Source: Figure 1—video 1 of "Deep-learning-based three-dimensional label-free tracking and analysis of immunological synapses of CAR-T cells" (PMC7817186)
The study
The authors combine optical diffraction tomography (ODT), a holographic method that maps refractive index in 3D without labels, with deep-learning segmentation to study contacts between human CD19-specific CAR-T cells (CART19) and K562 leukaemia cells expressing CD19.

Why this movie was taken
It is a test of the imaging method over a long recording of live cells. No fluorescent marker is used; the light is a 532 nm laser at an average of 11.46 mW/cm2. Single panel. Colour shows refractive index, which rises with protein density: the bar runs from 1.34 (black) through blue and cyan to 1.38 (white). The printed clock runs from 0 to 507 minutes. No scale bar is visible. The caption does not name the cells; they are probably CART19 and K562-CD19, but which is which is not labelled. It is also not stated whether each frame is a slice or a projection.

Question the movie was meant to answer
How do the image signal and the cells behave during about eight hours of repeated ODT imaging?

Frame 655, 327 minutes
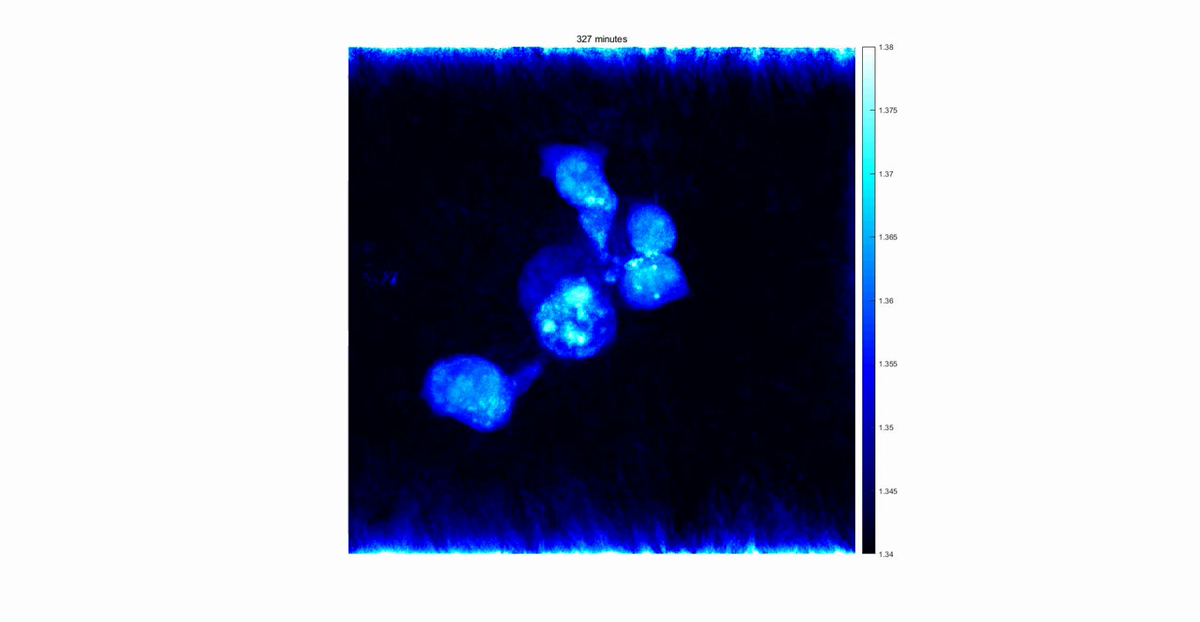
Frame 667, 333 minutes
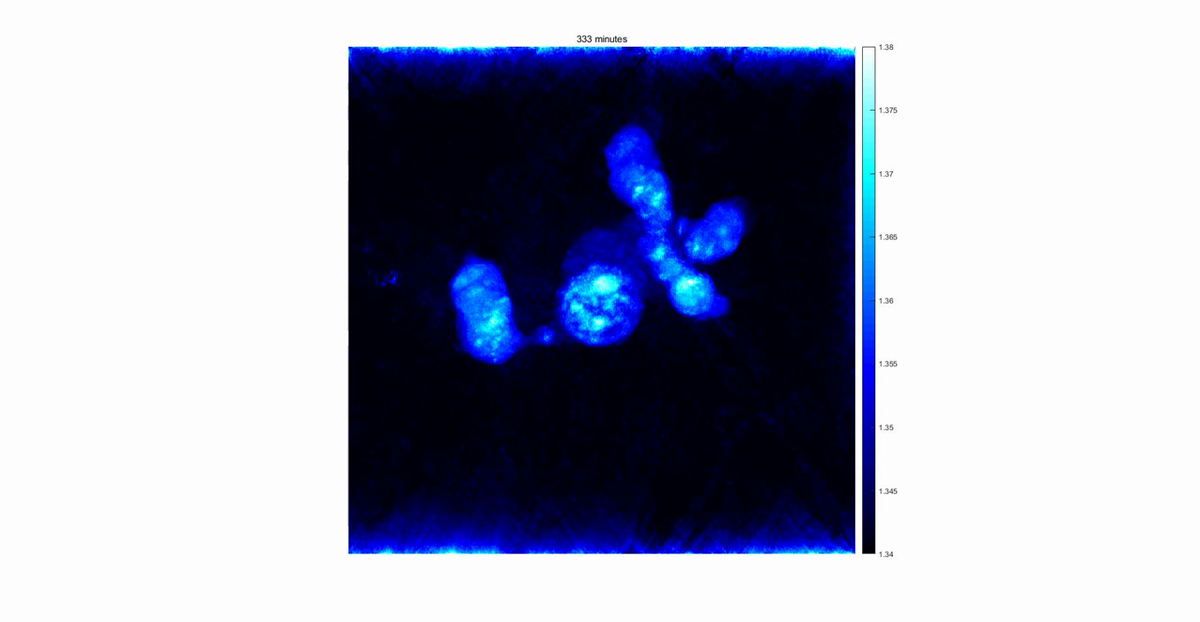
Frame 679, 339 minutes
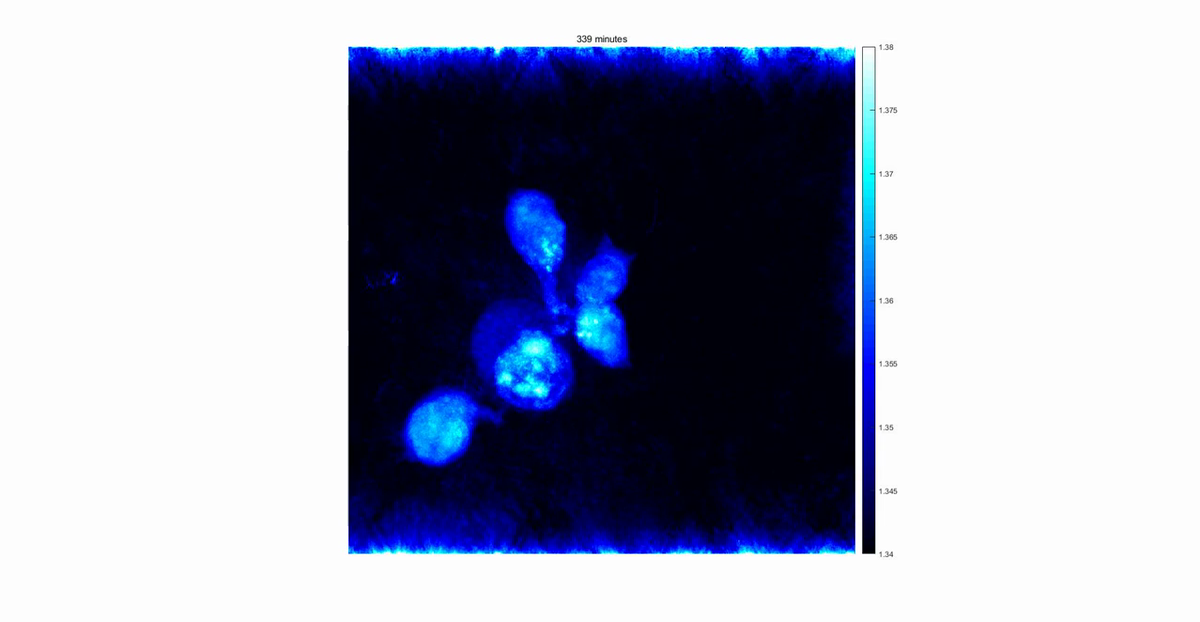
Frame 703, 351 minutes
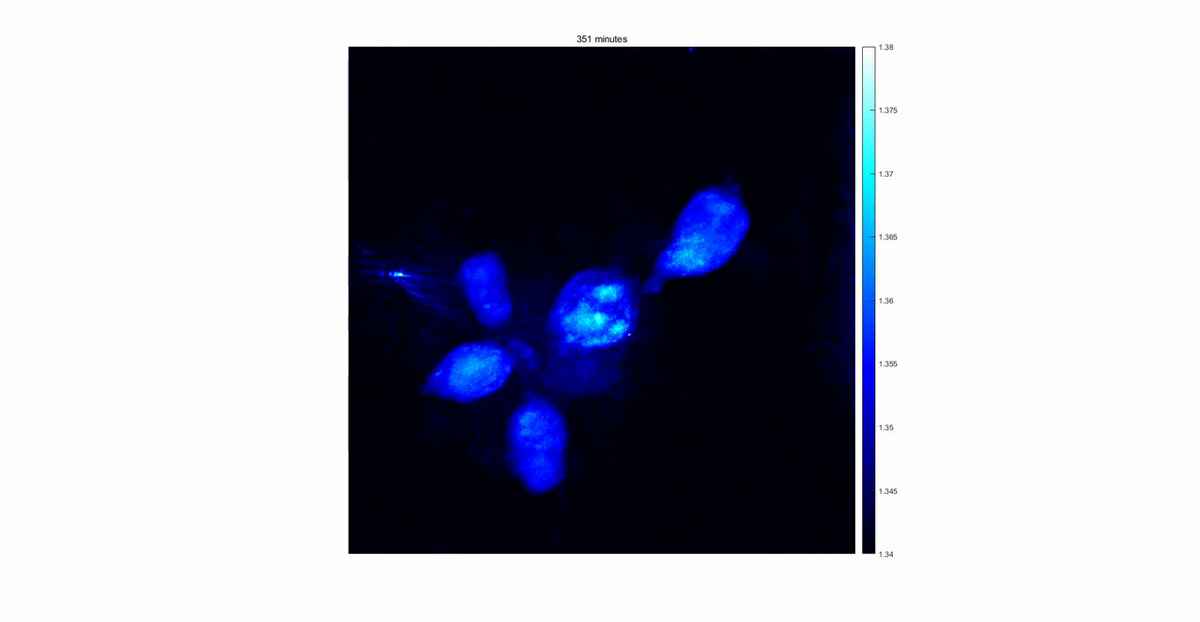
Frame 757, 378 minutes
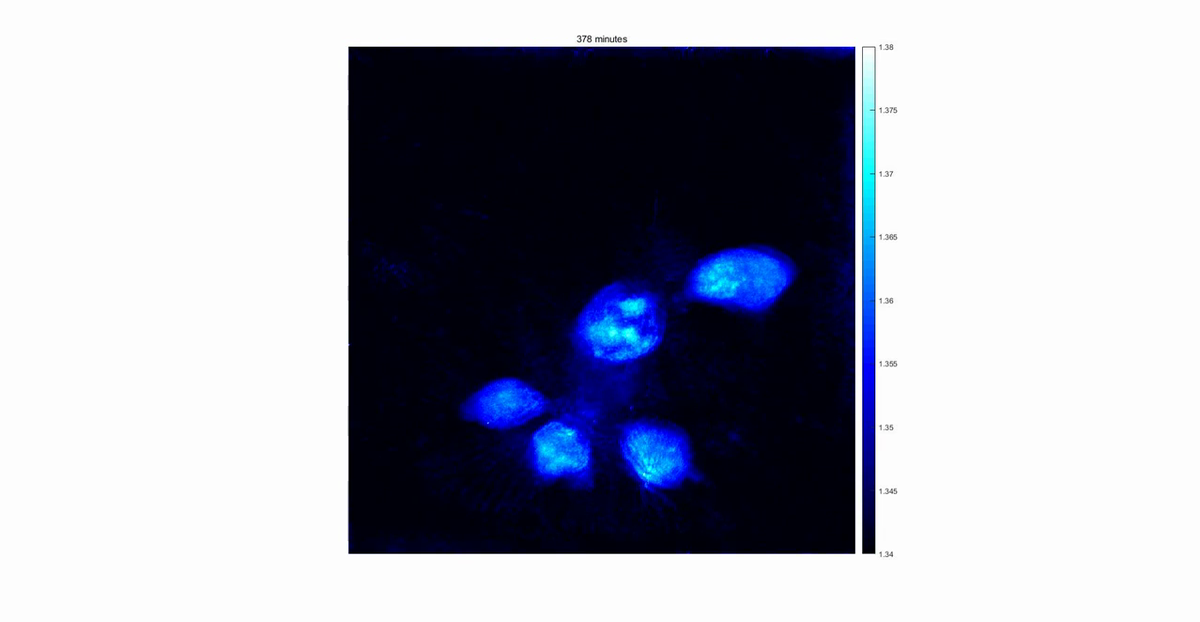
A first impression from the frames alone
Tails of several motile cells converge on one long-lived beaded hub, so the cells may be tied to each other as much as to the ballooned cell. Seen: from about 327 min, thin granular tails of up to three cells point to one small node next to the ballooned cell. The node is found again at 339, 348, 360, 390, 399, 417, 423 and 447 min while the cell bodies swing, round up, lengthen and sometimes lose their visible strand. Known: a T cell uropod is adhesive and can stay stuck while the front crawls. Inference: a shared junction outliving individual strands is more than separate uropods on a target. It may be tangled or adhered uropods, shed membrane holding cells together, or a patch of ballooned-cell membrane they all grip. Such a knot could keep CAR-T cells on a spent cell and limit serial engagement. In a slice or projection, unresolved tails could only appear to meet.

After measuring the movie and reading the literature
Several motile cells' tails share one beaded knot
In one recording, thin tails of two or three moving cells (probably CAR-T cells) pointed to the same small beaded knot beside one swollen cell for about two hours, but whether the tails are stuck to one another or only to the swollen cell could not be tested.

Whether these tails are joined to each other is untested: the movie shows no depth, no labels and no blocking or cutting. What follows is about one cluster.

A polarised T cell crawls with its front and drags a sticky rear, the uropod. Here several small motile cells surround one larger cell with a pale balloon. They are probably CAR-T cells and a K562-CD19 cell, but the movie does not label them.

The first reader's observation holds. From about 327 to 447 min a beaded node sits beside the ballooned cell, with two or three tails leading to it. I marked it in 32 of 43 clock steps to 453 min; the others, including 363-378 min, were viewed only. Beads average RI 1.359 against 1.348 around them. Body axes miss the node by a median 12 deg, against 34 deg for the target's dense centre. A blind fit from body axes lands closer to the beads than the random median in 27 of 31 steps, but within 25 px in only 11, and its score is no better than random in 7. Paths from cells to node hold more material than controls in 90% of instances, though target haze may help.

What the node is remains open. It keeps a steady 2D place on the target in 14 of 15 steps at 399-447 min, and roughly in 6 of 8 at 327-351 min. Turning with the target in the early period rests mainly on one 3-min jump. Between the periods the 2D place shifts from about +60 through 0 to -90 deg, with the node near or beyond the balloon edge at 381-393 min. That suits tails stuck to one another, but a tumbling target or a membrane tether fits too. One further cell holds the target by its own tail, so beads need no shared junction.

The claim that the knot traps cells on a spent target has no support here. One body looks free by 438 min, and the node breaks up by 450-456 min.

The five other movies show pairs only and cannot test it. The paper uses this movie to show absence of phototoxicity; the word searches and Figures 1, 4 and 8 show no such hub. Adhesive uropods joining T cells are known (PMC2965768), as is LFA-1/ICAM-1 aggregation (PMC6143661). Several tails at one node beside one target is what my keyword searches did not find. I judge it one new case of known uropod adhesion, at about even odds. The 3D stacks, if kept, could show whether tails meet in z.

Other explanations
(a) A patch or drawn-out tether of ballooned-cell membrane gripped by each cell separately, with no cell-to-cell link: about 25%. For: steady 2D place in 14 of 15 steps at 399-447 min and roughly in 6 of 8 at 327-351; a separate cell holds the target by its own tail. Against: 2D shift of about 150 deg between these periods, unless the target tumbled.
(b) Shed membrane or debris to which tails stick: about 14%. For: beads, dying-looking target. Against: most strands reach cell rears and the lone tail also carries beads at times. No label separates it from uropod tips.
(c) Projection coincidence of tails at different heights: about 8%. For: z is not shown, and slice or projection is not stated. Against: pointing persists over many orientations; blind fit 29 px against 78 px.
(d) Reconstruction or display artefact: about 3%. Edge bands and top-bottom ghosts are artefacts, but the hub moves with the cells in the field centre.

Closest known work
Nearest opened: PMC2965768: T cells contact other T cells through adhesive uropods, stable in 20-min live imaging. Same: uropod-mediated T-T contact. Differs: HIV-1 Gag-expressing cells, no ballooned target, no several-tail hub over hours. What is left as new: several tails at one beaded node beside one target for about 2 h, in one event.
PMC6143661 (opened): activated CD8 T cells aggregate through LFA-1/ICAM-1 and are retained in tumours. Same: activated T cells stick together. Differs: whole-cell aggregates, no tails or target hub.
PMC5059872 (search text only): hindered detachment from a dying target reduces serial killing. Differs: chemical treatment, no hub.
PMC8410835 (abstract only): several CTL act on one tumour cell. Differs: no tail hub.

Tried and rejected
Edge bands and wrap-around ghosts as source of the node: rejected, the hub is central and moves with cells. Rigid 2D patch over the whole period: rejected (+60 to 0 to -90 deg), but a 3D patch is not. Segmentation merged or missed bodies at some steps (e.g. 360, 393, 414, 444 min); these were kept in checks (444 min is missing from a check, and 417 min had too few bodies for). The minimax connectivity measure in a check saturated where bodies touched the hub and was replaced by a check. Permanent tying: not supported. Trapping on a spent target: not tested.
Corrections to my first version: the early steady period is 6 of 8 steps, not 5 of 6; 357-360 min also had large hub distances; the co-rotation rests mainly on one jump.

